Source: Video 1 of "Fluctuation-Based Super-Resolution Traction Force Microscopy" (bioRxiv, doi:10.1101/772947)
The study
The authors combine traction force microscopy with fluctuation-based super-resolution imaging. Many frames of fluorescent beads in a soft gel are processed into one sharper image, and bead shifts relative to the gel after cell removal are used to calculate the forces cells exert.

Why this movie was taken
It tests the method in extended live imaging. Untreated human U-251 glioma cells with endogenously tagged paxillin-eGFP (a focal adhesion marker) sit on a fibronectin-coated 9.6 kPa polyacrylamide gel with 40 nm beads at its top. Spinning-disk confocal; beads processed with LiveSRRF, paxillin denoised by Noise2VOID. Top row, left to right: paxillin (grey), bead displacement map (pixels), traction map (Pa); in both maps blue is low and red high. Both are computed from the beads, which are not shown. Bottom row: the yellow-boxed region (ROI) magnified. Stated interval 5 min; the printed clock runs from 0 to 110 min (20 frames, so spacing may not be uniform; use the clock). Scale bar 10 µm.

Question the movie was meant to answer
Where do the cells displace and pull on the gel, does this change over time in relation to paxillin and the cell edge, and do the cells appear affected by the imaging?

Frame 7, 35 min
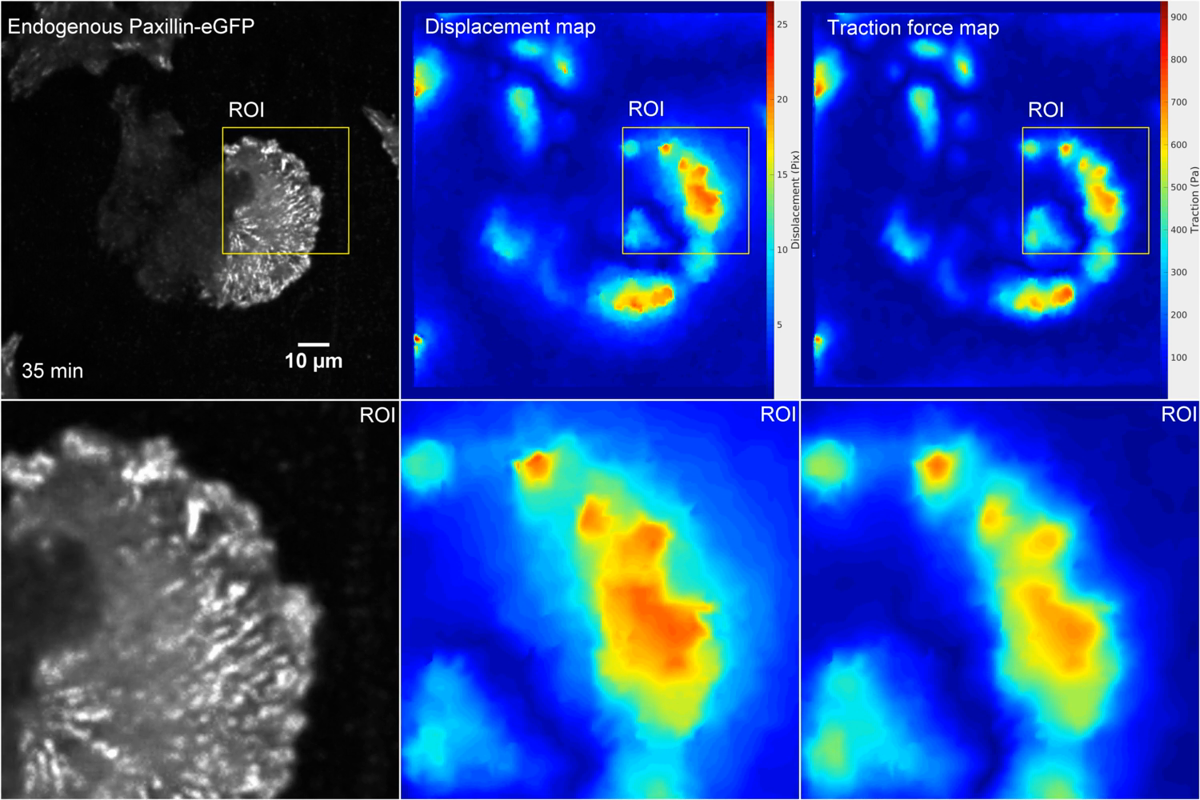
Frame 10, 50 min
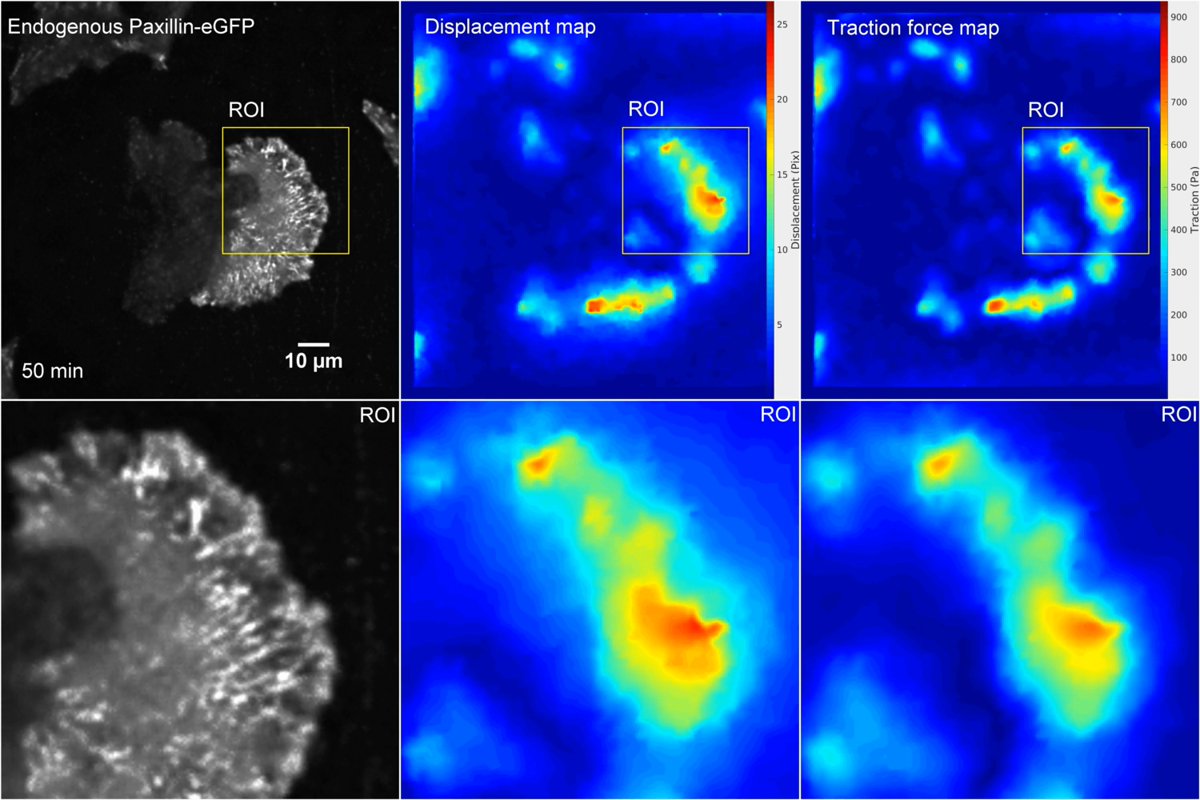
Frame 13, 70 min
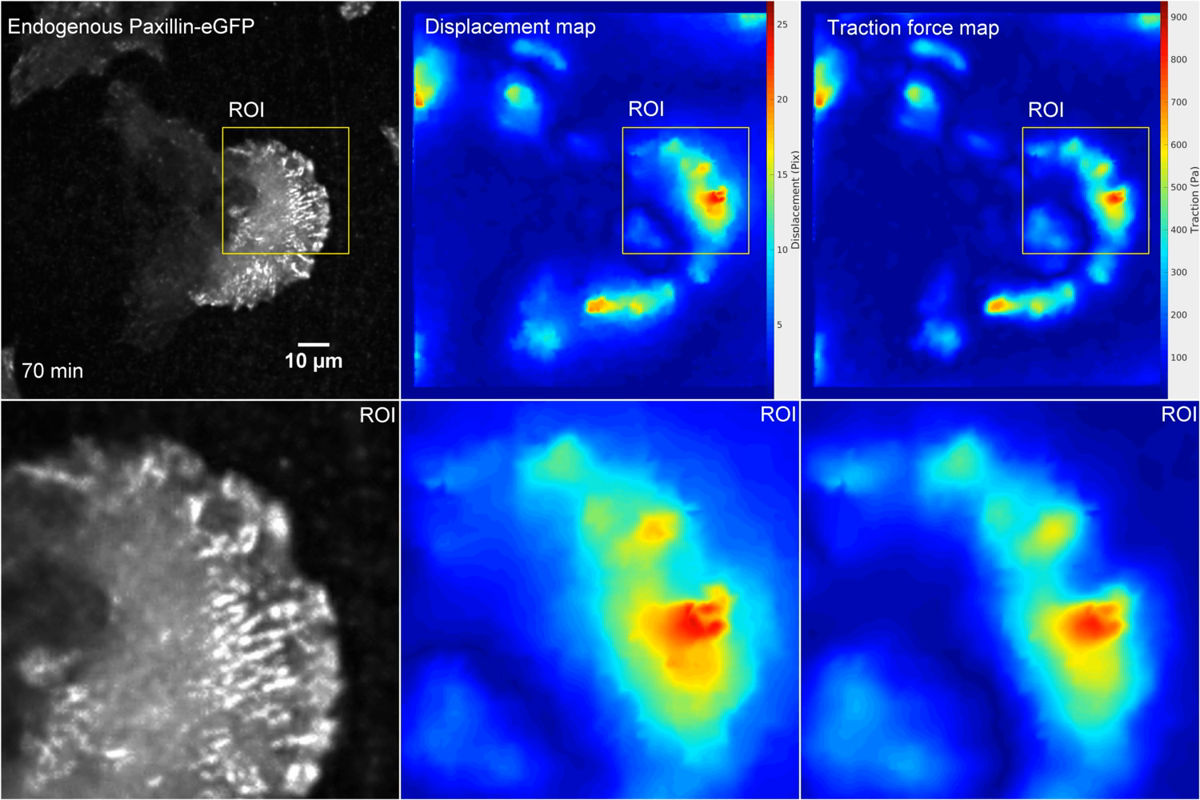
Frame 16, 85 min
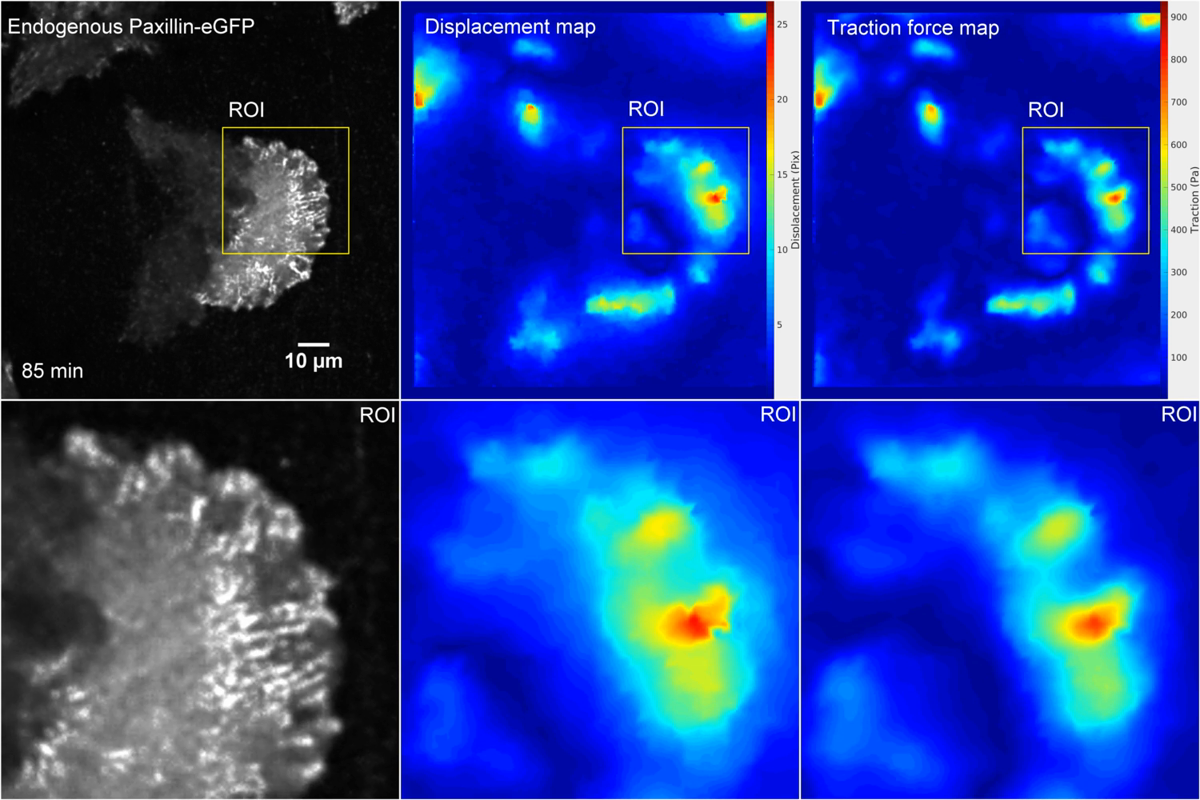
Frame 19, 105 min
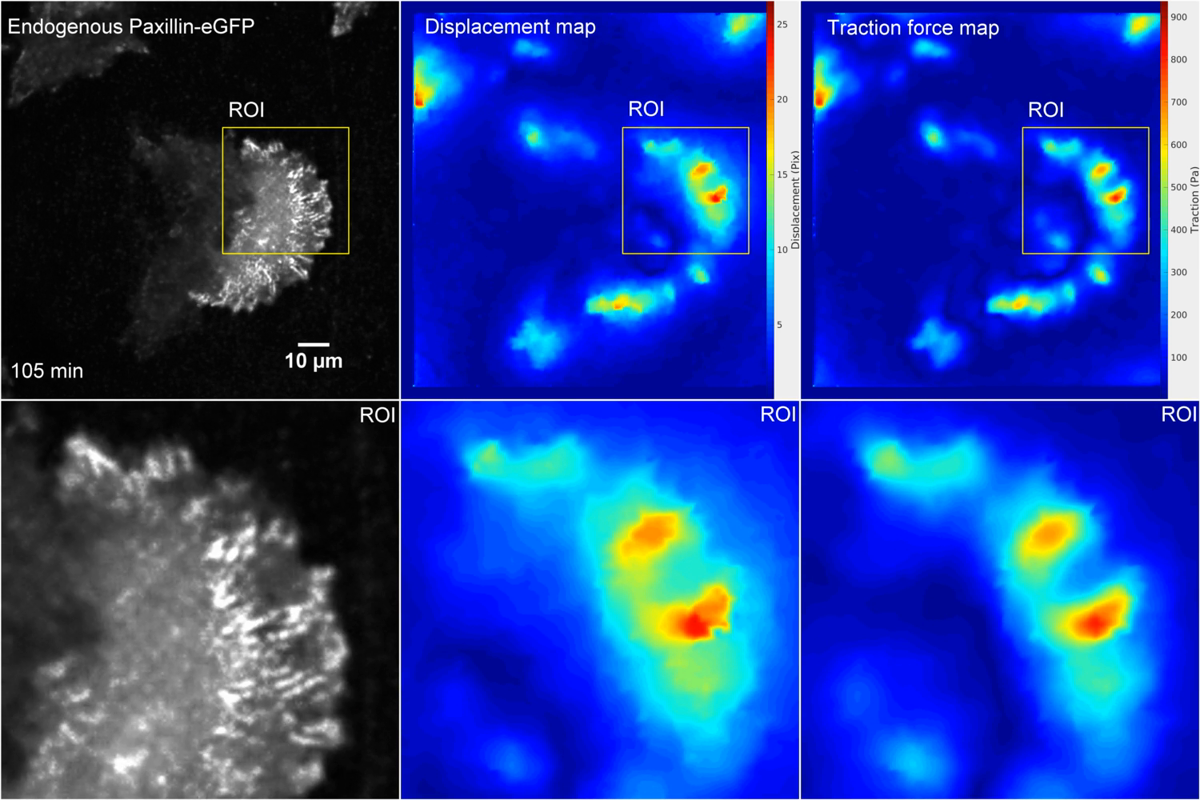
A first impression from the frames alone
Paxillin-rich rim lobes appear before, and close to, later traction foci. Seen: a paxillin-rich lobe sits at the bulge rim at about 30-40 min, while the traction peak is still a few micrometres inside and spread along the flank. By 50 min a compact focus sits almost where that lobe was and stays to 110 min. The shoulder repeats this: rim paxillin at about 65-70 min, and most traction gain by 95-100 min at a site just inside. So does the upper rear corner: a lobe at 85 min over about 320 Pa, loading to about 520 Pa by 110 min. Inference: paxillin may mark future loading sites by roughly 10-30 min, so a same-time comparison would understate the coupling. Adhesion maturation under tension is known; repeated site prediction with a lag of this size would be a useful quantitative result. Counterexample: the short parallel streaks near the rear corner form without a traction gain.

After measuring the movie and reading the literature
Pulling builds minutes after new cell edge arrives
In one cell, where the front moved onto fresh gel the adhesion protein paxillin appeared at once and pulling usually kept rising for about 25 minutes, but only 14 of 40 new bright paxillin patches gained clearly more pulling.

The front of this single glioma cell creeps over a soft gel. The question is whether paxillin-rich patches at its rim announce where it will later pull.

The evidence against comes first. Of 40 distinct new rim patches, only 14 gained more than 50 Pa in the next 25 min. Local gains in paxillin and traction are most correlated at zero delay in the ROI, and initial paxillin brightness does not predict later gain (rho 0.14, p 0.13). These largely meet the first reader's own refutation terms.

Of the three examples, the bulge is clear: paxillin reaches the later focus at about 25 min and traction there climbs from 356 to 669 Pa by 40 min, a lag nearer 10-15 min. The traction maximum stays about 4 um behind the edge. The shoulder is mixed: its focus had already loaded to 632 Pa at 40 min, before the cited patch, although a patch at 70 min did gain 123 Pa. At the upper rear corner paxillin and traction recover together, although a patch at 75 min gained 182 Pa. The traction map at 80 min is a copy of that at 105 min and overstates both sites.

Something real remains. The correlation has a one-sided tail in which traction follows paxillin for up to about 25 min; in outward-facing gel swept by the edge the best lag is 5-10 min. It is absent in the cell interior and short outside the ROI. Traction rose in 67 of 75 swept blocks, by 112 Pa on average. A traction profile simply riding behind the edge gives 49-72 Pa of this, and the excess has an interval above zero in all three models, though barely in one. Against a simple paxillin-first order, traction reaches half-rise before paxillin in 44% of blocks.

Does paxillin choose the site? Weakly at most. New rim points rich in paxillin gain more often than poor ones (38% v 12%), but about half of the lag tail survives pairing with distant sites swept at the same time.

The source paper shows the outward shift in Fig. 4e and S4a without analysing timing. The nearest opened work finds paxillin seconds before force, then a steady rise of both; another gives loading near 25 Pa/min, as at the bulge. Ordinary adhesion maturation behind an advancing edge is my inference; actin and myosin were not imaged here.

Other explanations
1. Bright paxillin marks specific future loading sites 10-30 min ahead. For: bulge (+310 Pa), corner lobe (+182) and one shoulder lobe (+123); new high-paxillin rim points gain >50 Pa in 38% (n=517) v 12% of low-paxillin points (n=158), rho 0.24, all overlapping samples; observed r exceeds the matched-arrival null 95% at 0 and +10 min (0.22 v 0.11; 0.17 v 0.09). Against: 26 of 40 new lobes gain no more than 50 Pa; initial paxillin v later gain rho 0.14, p 0.13, n=124; pairing with distant sites swept at the same time reproduces about half of the +5 to +20 min tail; zero-lag peak. Probability 0.12.
2. Geometry or blur alone: a smooth traction field riding with the edge, no loading delay. For: explains 44-64% of the mean rise, half the rise precedes edge arrival, steady 4 um offset. Against: excess rise over all three profile models and their short lag tail at 5-min steps. Probability 0.12.
3. Artefact of splice, drift or display. The 80 min traction map is a true copy, but the tail is also in displacement, which is not copied. Methods state that adhesion images in live TFM are registered with the bead drift table, and an early bright adhesion coincides with its traction spot. Probability as main cause 0.01.

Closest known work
Nearest, PMC8009661 (opened): paxillin, talin and vinculin in nascent adhesions against high-resolution traction in ChoK1 cells. In maturing adhesions paxillin appears about 4 s before force onset, then fluorescence and traction rise steadily over lifetimes above 15 min; very many adhesion complexes transmit no measurable force. Same: paxillin before force, gradual rise, many sites that do not load. Different: single adhesions at 1.6-2 s, versus 5 min frames and micrometre lobes in one U-251 cell; the 5-25 min here is build-up, not onset delay.
PMC3726642 (opened): U2OS paxillin puncta appear at the edge and elongate as traction rises, mean loading rate about 25 Pa/min. Same process and time scale; no site-prediction claim in the passages read.
PMC3556026 (not opened, abstract opening only): force mapping at forming adhesion sites with optical tweezers.
Left as new: only the unproven possibility that rim paxillin adds site information beyond edge arrival.

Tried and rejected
80 min traction map as shown: rejected as a copy of 105 min. Rim paxillin at each point v traction gain: mean rho 0.04 at 25 min, partial 0.16, about 0.06 in the last third. Interior adhesions: no paxillin lead, correlations slightly higher at 0 to -5 min. Outside the ROI at coarser scale: only 0 to +5 min. My first lobe count (77 detections, 36% gaining >50 Pa) counted lobes repeatedly; linked, it is 14 of 40 (35%). Could not be run: many cells, raw bead data, actin or myosin label, faster sampling. Limits: 20 frames, missing clock times interpolated, display images, denoised paxillin with up to about 1.5% near-saturated ROI pixels, dependent blocks (15 spatial clusters), so p values are descriptive.

